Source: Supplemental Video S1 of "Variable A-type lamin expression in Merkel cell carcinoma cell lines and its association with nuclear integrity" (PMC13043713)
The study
The authors compare nuclear lamins, nuclear shape and nuclear envelope integrity in human Merkel cell carcinoma lines with or without Merkel cell polyomavirus, using immunostaining, blotting, RNA measurements and live imaging.

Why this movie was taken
To follow nuclear envelope integrity in living cells. The cells are MCC13, an adherent virus-negative line, transfected with NLS-EYFP (shown green), a fluorescent protein carrying a nuclear localization signal, which gathers in the nucleus when the envelope is intact. Expression may differ between cells. Single fluorescence panel, IncuCyte Zoom, 20x magnification, one image per 15 s, 494 frames, imaged 24-48 h after transfection. The printed yellow clock (minutes:seconds) runs from 00:00 to 123:15. No scale bar is visible in the frames supplied.

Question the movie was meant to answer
How is the NLS-EYFP signal distributed within individual cells over about two hours, and does that distribution change?

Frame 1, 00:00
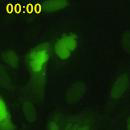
Each of these Merkel cell carcinoma cells is sorting NLS-EYFP between nucleus and cytoplasm. Importins carry the reporter through the nuclear pores and RanGTP releases it inside, so continuous import outpaces any slow leak back. That gradient needs a sealed envelope, which the lamina supports mechanically. In other cancer cells, an interphase rupture spills such a reporter into the cytoplasm within minutes or less, and it returns after membrane repair that involves BAF and ESCRT-III. One image every 15 s should catch such a loss and recovery.

At the start, most expressing cells hold the reporter in compact, mostly oval nuclei with little cytoplasmic signal, so import and the barrier appear to be working. Brightness differs widely between cells, probably because each took up and expressed a different amount of plasmid. One nucleus near the centre is deeply notched and lobed yet keeps its reporter, so an abnormal shape does not by itself mean a leak. Its brighter neighbour has an irregular nucleus and weaker signal along its elongated cell body. This could be a recent or partial leak, import saturated by high expression, or out-of-focus light; a single frame cannot decide, but a sudden change in the nucleus-to-cytoplasm balance would.

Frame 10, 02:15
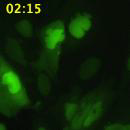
The envelopes in view are holding a steady balance: over these two minutes no cell visibly spills its reporter or recovers it. The lobed nucleus keeps both its notch and its NLS-EYFP, and its neighbour's weak cytoplasmic signal neither surges nor clears. That argues against a rupture caught in its first moments, but a slower recovery from an earlier leak remains possible. The cells keep their spacing while the whole field shifts, so this is stage movement, not migration.

The shift reveals more of a very bright cell, with a bent nucleus and obvious reporter throughout its cytoplasm. Since the two brightest cells both show cytoplasmic signal, heavy expression probably outruns import there, though a past leak could look the same. Saturation explains less well a dimmer cell near the lower edge, where streaky reporter spreads broadly without one clear nucleus. It may have lost compartmentalization, or its nucleus may be strongly folded or overlapped by another cell; whether the reporter re-concentrates would help decide.

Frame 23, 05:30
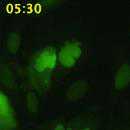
The envelopes still hold their cargo: no cell shows the paired nuclear loss and cytoplasmic gain that a rupture would produce. The bent nucleus stays brighter than its cytoplasm until stage drift carries it to the edge, which fits steady import under heavy expression better than a fresh leak. The irregular central nucleus looks more lobed and slightly dimmer, but its cell body does not brighten in return, so changing focus or slight nuclear rotation is more likely than spillage.

The streaky cell now reads differently. Before it drifts mostly out of view, its reporter resolves into sharply edged bands separated by dark slits, with only faint signal around them. I earlier raised lost compartmentalization; a deeply folded or multilobed nucleus that retains NLS-EYFP now fits better. The notched nucleus also keeps small, dimmer projections at one end, possibly blebs or thin lobes. Such sites often rupture in other cells, but here they persist without visible leakage.

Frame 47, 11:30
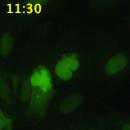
The brightest central cell is reshaping its nucleus while keeping NLS-EYFP enclosed, so strong deformation does not visibly open its envelope. Over these six minutes its lobes and clefts gradually rearrange: a cleft deepens on one side while a blunt lobe extends toward the cell body on the other. The nucleus stays bright throughout. The cytoplasmic signal looks stronger late on, but the cell body is also drawing into a narrower, longer shape, which could thicken it along the optical path, so I would not call this a leak.

This cell and its nucleus also shift relative to the notched neighbour, and two oval nuclei move differently again. Stage drift alone no longer explains the motion; some cells are migrating. Actomyosin and microtubule forces probably pull on a compliant nucleus, though lamina stiffness is not measured here.

A small cytoplasmic spot persists below the nucleus, possibly a micronucleus or reporter aggregate. The notched nucleus keeps its dim projections and its cargo.

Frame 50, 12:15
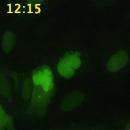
The brightest cell keeps its reporter compartmentalized while it continues to move: over these 45 s its nucleus and the small cytoplasmic spot shift together relative to the notched neighbour, keeping their spacing. That fits whole-cell movement carrying nucleus and cytoplasm along, rather than the nucleus sliding through a stationary cell. It does not settle whether the spot is a micronucleus or an aggregate.

The pointed lobe facing the cell body and the cleft on the opposite side persist, with only minor changes in outline that focus could explain. A dim rim of cytoplasmic NLS-EYFP borders the nucleus and continues into the cell body. Because a small soluble protein usually spreads through cytoplasm within seconds, a sizeable new rupture should brighten that whole compartment between images. No such step appears, so high expression or an older, slowly clearing leak remains likelier than fresh spillage. The notched nucleus likewise retains its cargo and dim projections.

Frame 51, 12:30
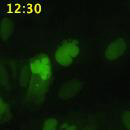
The envelopes come through these 15 s without visible leakage. All the cells jump together by nearly the same distance, which is a stage shift; active migration would not carry them equally.

The brightest cell's nucleus now resolves into several blunt lobes separated by narrow dark clefts, where its upper margin had looked blurred. Sharper focus after the jump is the likeliest cause, since earlier remodelling took minutes, although a small real change cannot be excluded. The clefts are probably envelope infoldings or gaps between lobes that exclude NLS-EYFP, so this nucleus is more deeply folded than its outline suggested. Its cytoplasm stays dimmer and does not brighten, which argues against a sizeable new rupture, and the cytoplasmic spot keeps its place below the nucleus.

The notched nucleus also retains its reporter and dim projections. At the lower edge, a compact nucleus and reporter-filled lobes enter view, but the lobes are too cut off to tell folding from fragmentation.

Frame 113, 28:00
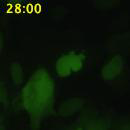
The brightest central cell has lost its nuclear compartment, most likely through a large nuclear envelope rupture. Until 22:15 its clefted nucleus held NLS-EYFP while one lobe narrowed into a finger. Reporter begins to spread around it at 22:30, and by 22:45 the nucleus has dimmed sharply and the whole cell body is filled. A paired loss and gain within about 30 s fits soluble protein escaping through a breach. A focus change cannot explain it, because the notched neighbour stays sharp throughout.

At 28:00 the reporter is still nearly even, so import has not restored the gradient in over five minutes. The hole may still be open, or resealed with import lagging. Mitotic envelope breakdown is less likely, since the cell keeps a tapered tail and shows no condensed chromosome shadow, but it is not excluded.

Two neighbours probably ruptured first, though less completely or for less time. The notched nucleus loses about two-fifths of its signal between 14:15 and 14:45 as a haze rises around it, partly refills by 18:45, drops again at 19:15 and is full by 23:15. The oval nucleus beyond it spills across its cell at 16:30 and regains an outline over the next several minutes. Other nuclei stay sharp meanwhile.

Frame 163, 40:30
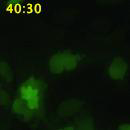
The ruptured cell has rebuilt its nuclear compartment, so its envelope has probably resealed well enough for import to outpace leakage again. NLS-EYFP stays nearly even through 34:15, over eleven minutes after the loss. A faint nuclear zone emerges by 36:15, is distinctly lobed by 38:30, and by 40:30 is the brightest nucleus in view. The surrounding cytoplasm dims as it fills, which points to re-import of existing reporter rather than new synthesis. A long lag followed by rapid refilling suggests that repair, or restoring the RanGTP gradient, was limiting; this movie cannot separate them.

One lobed nucleus returning, without two daughters, further favours rupture over mitosis, although failed division is not excluded. A dimmer rounded lobe beside the nucleus may be cytoplasm or a neighbouring cell.

The neighbours leak again and recover faster. The notched nucleus loses about two-fifths of its signal from 29:15 to 30:30 as its surroundings brighten, then largely recovers by 33:00; a smaller drop follows at 38:45 and is refilling by 40:30. The oval nucleus spreads its reporter through its cell within one interval at 35:15 and is outlined again by 38:30. Sudden losses, slow recoveries and sharp neighbours fit partial or short-lived ruptures better than defocus.

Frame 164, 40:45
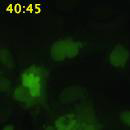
The rebuilt nucleus holds its NLS-EYFP through these 15 s, so import still outpaces any remaining leak. Its lobes and clefts keep nearly the same arrangement, and the surrounding cytoplasm neither brightens nor clears measurably; one interval is too short to show whether refilling has reached a plateau. The envelope has therefore regained its barrier without the nucleus rounding up, so the folds probably reflect lasting cytoskeletal or lamina constraints, neither of which is imaged here. All the cells jump together, a stage shift rather than migration, and the notched and oval nuclei keep their reporter.

The shift brings a cell at the lower edge into view, with reporter curving around a dark centre and fainter signal spreading beside it. This may be a ring-shaped or strongly folded nucleus, or cytoplasmic reporter around a vacuole or an excluded nucleus. It was mostly out of view before, so its appearance is not evidence of a new rupture.

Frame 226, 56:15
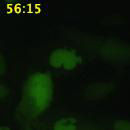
The brightest cell's nuclear envelope has probably ruptured again, about 28 minutes after the first loss, so resealing restored the barrier but not lasting resistance. Until 50:15 its nucleus kept NLS-EYFP and narrowed along the cell axis, with finger-like lobes, becoming more than twice as long as wide. One image later, at 50:30, the nucleus has dimmed and the cell body has filled, as expected when a soluble protein escapes through a sizeable breach. Signal is nearly even at 53:45; the vague brighter core at 56:15 could be early re-import or simply thicker cytoplasm. Narrowing preceded both losses, so cytoskeletal squeezing of a weakly supported envelope is a plausible cause, though neither force nor lamina is measured.

The oval nucleus beyond the notched one also leaks repeatedly. It loses its outline between 49:00 and 49:15, is compact again at 53:45, and is diffuse from 54:45, with faint reporter stretching along the cell. The notched nucleus stays sharp through both events, so defocus explains them poorly. The notched nucleus refills after its 38:45 loss and then holds its cargo, cleft and projections included.

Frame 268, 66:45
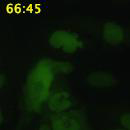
The brightest cell is now cycling between repair and rupture, with a much shorter respite. The vague core I could not interpret at 56:15 was probably early re-import, because by 59:45 NLS-EYFP fills a distinct, ragged-edged nucleus, which keeps brightening until 60:45. Within the next 30 s that contrast collapses and the whole cell body is lit, probably a third rupture; it remains poorly compartmentalized at 66:45. The weak site may have reopened before repair matured. This time the nucleus was compact, almost as wide as long, when it failed, so the narrowing seen before the first two losses is not required. The cell meanwhile extends a broad process beneath the notched nucleus, so protrusive forces could be straining the envelope, though this is only a correlation.

A cell below it also leaks: its clefted nucleus is sharp at 58:30 and blurred by 58:45, with reporter spread around it, and a dim clefted compartment returns by 64:45-66:45. The oval nucleus beyond the notched one regains its outline from 59:45 and brightens as its cytoplasmic streak fades, strengthening the case for leak and repair. The notched nucleus stays sharp and filled, so a field-wide focus change is unlikely.

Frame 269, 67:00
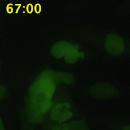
The brightest cell is still between rupture and recovery: over these 15 s its NLS-EYFP stays spread through the cell body and into the broad process, with no sharp nuclear edge returning. Import therefore has not visibly outpaced leakage, which is no surprise when its first recovery took more than eleven minutes. All the cells jump together, so this is another stage shift and not migration.

Within the cell body, a vague dim patch now resolves into a small, rounded dark area that moves with the cell. It could be a nucleolus, which often excludes soluble fluorescent proteins and would mark the hidden nucleus, or a vacuole or other organelle. Slightly different focus after the jump probably explains its clarity.

The leaking cell below keeps its dim, clefted compartment with little change, so its partial recovery is holding. The notched nucleus retains its cargo and projections, and the oval nuclei show no clear new loss.

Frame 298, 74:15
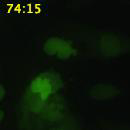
The brightest cell has rebuilt its nuclear compartment a third time, so its envelope repair still works after repeated failure. NLS-EYFP gathers into a vague zone by 69:30-70:30, then a sharp, lobed nucleus with a pointed tail by 73:00-74:15, while the surrounding cytoplasm dims, as expected for re-import. Recovery begins about eight to nine minutes after the 61:00-61:15 collapse, no slower than after the first rupture. The refilled nucleus lies above where the dark area would have moved, so a vacuole or other cytoplasmic structure now fits better than the nucleolus I suggested.

The broad process narrows and withdraws, briefly leaving a small remnant. The first recovery also accompanied tail loss, so falling traction may help the envelope reseal, though this is only a correlation.

The clefted nucleus below loses contrast at 68:45 and is nearly even with its cytoplasm by 70:45, so its partial recovery did not last. Dim lobes return from 72:15 and are clearest at 73:45 before softening again at 74:00, which suggests import working against an envelope that seals poorly. The oval nucleus beyond the notched one loses its edge between 72:30 and 72:45, probably leaking again; the notched nucleus holds its cargo.

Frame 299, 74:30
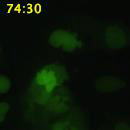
The brightest cell's rebuilt nucleus keeps its NLS-EYFP through these 15 s, so import still outpaces leakage after the third repair. Its pointed tail persists and the cytoplasm beside it stays dim, without the cell-wide brightening a sizeable new breach should cause. All the cells jump together by about the same distance, so this is a stage shift and not migration.

The nucleus's upper margin now resolves into several blunt lobes separated by narrow clefts. Slightly different focus after the jump is the likelier cause, since earlier remodelling took minutes. The refilled nucleus is therefore still deeply folded, and resealing has not relieved whatever deforms it.

The clefted nucleus below keeps dim lobes around dark gaps at low contrast, so it is only partly compartmentalized and neither clearly refills nor empties. The oval nucleus beyond the notched one keeps a soft edge, so its probable leak is neither resolved nor visibly worse. The notched nucleus retains its cargo and projections. Two compact, reporter-filled nuclei come further into view at the side, apparently intact.

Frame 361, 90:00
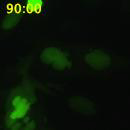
The brightest cell's third repair is lasting: its nucleus stays filled with NLS-EYFP throughout, about 17 minutes after its sharp edge returned. This is its longest observed respite since the first rupture, so my 66:45 view of ever-shorter respites no longer fits. Its pointed lobe broadens and the nucleus bends into an elongated crescent without visible leakage. Meanwhile the cell moves away from the notched neighbour, drawing out a tapered tail with thin strands after 84:45, probably retraction fibres. Holding through this weakens the idea that protrusion or traction alone triggers rupture; a reinforced repair site is possible but unseen.

The clefted nucleus below refills gradually into bright bands by 83:30, then loses them between 83:45 and 84:00 as reporter spreads around it, and is lobed again by 87:45. The ring-shaped compartment of the cell beneath stays crisp throughout, so a renewed leak and repair fits better than defocus. The oval nucleus beyond the notched one is diffuse at 77:00, with faint reporter along its cell, then regains its outline from 79:45 and is sharp by 87:30, fitting another leak and repair. The notched nucleus still holds its cargo.

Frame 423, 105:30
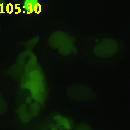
The brightest cell's envelope is probably leaking a fourth time, so the repair I called lasting at 90:00 held for about 30 minutes, longer than its earlier respites. Its crescent nucleus becomes broader and more compact by 97:45 and keeps a clear edge at 102:45. One image later, at 103:00, it is dimmer as reporter rises around it, and the bright zone is drawn out along the cell axis only afterwards, so elongation here follows the leak. By 105:30 the cytoplasm is brighter still. A brighter core remains, unlike the near-even signal after the first two losses, which suggests a smaller breach or import partly keeping pace. Before the leak, the cell moves back toward the notched neighbour with a forked process, which then retracts into a thin tail. Pulling on the nucleus remains plausible but unproven.

The clefted nucleus below becomes diffuse again by 98:45 and its lobes return from 102:15. The lower-edge cell's reporter forms a sharp ring around a dark centre, best seen at 103:00; a ring-shaped nucleus seems likelier than wrapped cytoplasm. The oval nucleus dims abruptly at 100:30 and recovers within about two minutes, probably a small leak; the notched nucleus holds its cargo.

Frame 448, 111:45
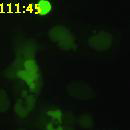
The brightest cell is repairing its envelope a fourth time, since import is again concentrating NLS-EYFP in the nucleus. The vague core of 105:30 gains contrast by 106:30-108:30. By 109:45-111:45 it is a clearly edged nucleus with a side lobe and a knobbly tail, while the cytoplasm dims. This recovery takes about six to nine minutes from the 103:00 leak and starts from a partly retained gradient, supporting a smaller breach. The thin tail retracts by 108:30, yet a broad, faint protrusion then spreads from the same end as the nucleus refills, so recovery does not require the cell to stop protruding.

The clefted compartment below goes diffuse between 106:45 and 107:00, and its lobes return from 109:15. The ring-like nucleus beside it stays crisp, so a leak with quick repair is likelier than local defocus; the notched and oval nuclei stay filled.

Beyond them, a round, uniformly bright cell wanders back and forth within minutes, so it is probably loosely attached or detached, perhaps dying or mitotic.

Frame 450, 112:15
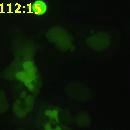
The brightest cell's envelope keeps its barrier through these 30 s, so import still outpaces leakage after the fourth repair. Its nucleus holds NLS-EYFP in the same blunt lobe, side lobe and tail, while the cytoplasm and broad protrusion show no clear brightening. This is too short to show whether refilling is complete. The clefted compartment below it keeps its dim reporter, and the notched and oval nuclei stay filled.

At 112:00 the field jumps and then returns, briefly exposing more of the lower-edge cell. Its reporter forms an angular lobe joined by a narrow neck to a cup around a dark centre. This continuity favours one strongly lobed or partly ring-shaped nucleus, though closely apposed fragments cannot be excluded.

The round cell follows the stage jump here and slips only slightly relative to its neighbours, consistent with loose attachment.

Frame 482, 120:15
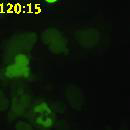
The brightest cell's fourth repair is holding while the cell migrates: NLS-EYFP stays in a sharply edged nucleus throughout. The nucleus draws in its knobbly tail between 113:30 and 117:30, becoming a compact, three-lobed shape. Meanwhile the rear cytoplasm withdraws, the side extension retracts after 117:30, and the faint protrusion becomes a distinct fan toward the notched neighbour, with the nucleus advancing behind it. The fan's visibility probably reflects cytoplasm flowing forward, since the nucleus does not dim. Protrusion alone is therefore not enough to reopen the envelope. Nuclear elongation preceded the first two losses but not the third, so no single shape change predicts failure.

The clefted compartment below goes diffuse between 115:15 and 115:45, partly returns at 117:30 and blurs again by 119:00, fitting a weakly sealed envelope; the ring-like nucleus beside it stays crisp, so local defocus is less likely. The oval nucleus beyond the notched one is sharp at 118:45, but at 119:15 its reporter fills the whole outline of its cell, a clear new leak, and it is still dim at 120:15. The notched nucleus holds its cargo.

The lower-edge cell, now fully in view, carries reporter in a lobed, nearly closed ring, strengthening the case for a ring-shaped nucleus.

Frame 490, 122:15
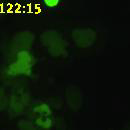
The brightest cell's fourth repair still holds as its nucleus is carried forward: NLS-EYFP stays sharply enclosed while the nucleus moves farther into the fan, toward the notched neighbour. Its upper lobe and base merge into a smoother, more triangular outline, and the fan narrows without a rise in cytoplasmic reporter that would signal a breach. Cytoskeletal pulling or pushing is probably reshaping the nucleus within what the resealed envelope can tolerate.

The oval nucleus repairs its leak: it regains an edge by 120:30 and is clearly outlined by 121:30-122:15, while the reporter that had filled its cell fades. Refilling within about three minutes of the 119:15 loss is much faster than the brightest cell's first recovery, so its breach was probably smaller or sealed sooner. The notched nucleus only continues its slow dimming, with no abrupt change in brightness or edge, so a focus shift is a poor explanation for the oval nucleus's loss and return.

The clefted compartment partly resolves around a dark centre by 121:15, then blurs slightly, so lasting re-import is not established. The ring-like nucleus keeps its cargo.

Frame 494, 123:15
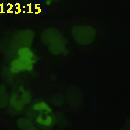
The brightest cell's envelope ends the movie sealed: its nucleus holds NLS-EYFP sharply about 13 minutes after regaining a clear edge, and it edges slightly closer to the notched neighbour without its cytoplasm brightening.

The clefted compartment below regains contrast around a dark slit, most clearly at 123:15. Import may be refilling it again, but the ring-like nucleus beside it also looks crisper, so better local focus may contribute. A dim oval nucleus to the other side of the ring-like one fades and loses its outline. It could be leaking or leaving focus; so little reporter, diluted into cytoplasm, would be hard to detect. The notched and nearer oval nuclei end filled.

Over two hours, then, at least four neighbouring nuclei lost and regained part or all of their reporter: the brightest cell's most completely, the oval and clefted ones most often, and the notched one partially and only in the first forty minutes. Each loss came within one or two images and each recovery took minutes, as expected for rupture and repair. Repair works but has not prevented recurrence. A weak lamina is a plausible cause, but this movie does not measure it.

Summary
Importins concentrate NLS-EYFP in the nucleus, and a sealed envelope limits leakage, so the nucleus-to-cytoplasm balance reports both barrier and import. Early on, most expressing cells held the reporter in their nuclei. At least four neighbouring nuclei then probably ruptured, each losing signal within about 15-30 s and regaining it over minutes. The brightest cell lost its gradient at 22:30-22:45, 50:30, 61:00-61:15 and, partly, 103:00. It refilled by 36:15-40:30, 59:45, 73:00 and 109:45-111:45, and stayed filled to 123:15. Mitosis fits poorly, since one lobed nucleus returned without visible daughters.

The notched nucleus leaked partially at 14:30, 19:15, 29:30 and 38:45, losing up to about two-fifths of its signal, and then held. The oval nucleus beyond it leaked at least seven times between 16:30 and 119:15, and the clefted nucleus below the brightest cell at least six times between 58:45 and 115:45. Neighbouring nuclei stayed sharp during these events, so defocus explains them poorly. Cells also dimmed overall, possibly through photobleaching, so compartment contrast is safer evidence than brightness.

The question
The movie answers this clearly for the brightest cell and its near neighbours. NLS-EYFP was mainly nuclear in most expressing cells at 00:00, with cytoplasmic signal in the brightest ones. In the brightest central cell it was nuclear at 12:30, spread through the cell at 28:00, nuclear at 40:30, spread at 53:45 and 66:45, nuclear from 74:15 to 102:45, partly spread at 105:30 and nuclear at 123:15. Distribution therefore changed repeatedly within single cells, and loss and repair differed in depth and frequency between them.

Very dim cells remain uncertain because many entered or left view or were close to background. The breach itself is not visible, no lamin is shown, and the cell line is likely but not certain.

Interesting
1. After its first rupture the brightest nucleus stayed nearly unfilled for over eleven minutes, whereas the notched nucleus largely recovered from its 29:30 leak in about four and the oval one from its 119:15 leak in about three. In other cells, repair takes from minutes to hours (PMC9512039). Breach size, sealing or restoring the RanGTP gradient could each be limiting. The difference is clear; its cause is a guess. Imaging BAF or CHMP4B with a Ran sensor would separate them.

2. No single nuclear shape predicted failure. The brightest nucleus elongated before its first two losses, to about 1.7 and 2.3 times longer than wide, but was compact before the third and only slightly elongated before the fourth, and it held as an elongated crescent near 90:00. The notched nucleus leaked four times, then kept its notch and projections for over 80 minutes without leaking. Local curvature may matter more than overall shape: in other cells, high curvature dilutes lamin B and favours rupture, which myosin-II inhibition suppresses only modestly (PMC8928808). Confidence is low; tagged lamin B1 with leakage measured across many cells would test it.

3. A lower-edge cell held reporter in a lobed, nearly closed ring at 123:15. A ring-shaped nucleus, perhaps formed around the centrosome or after abnormal division, is moderately likely; cytoplasm wrapping a vacuole is not excluded. It showed no clear leak while the clefted nucleus beside it repeatedly did. Confocal stacks with DNA, lamin and centrosome markers would decide, and tracking from division would show its origin.

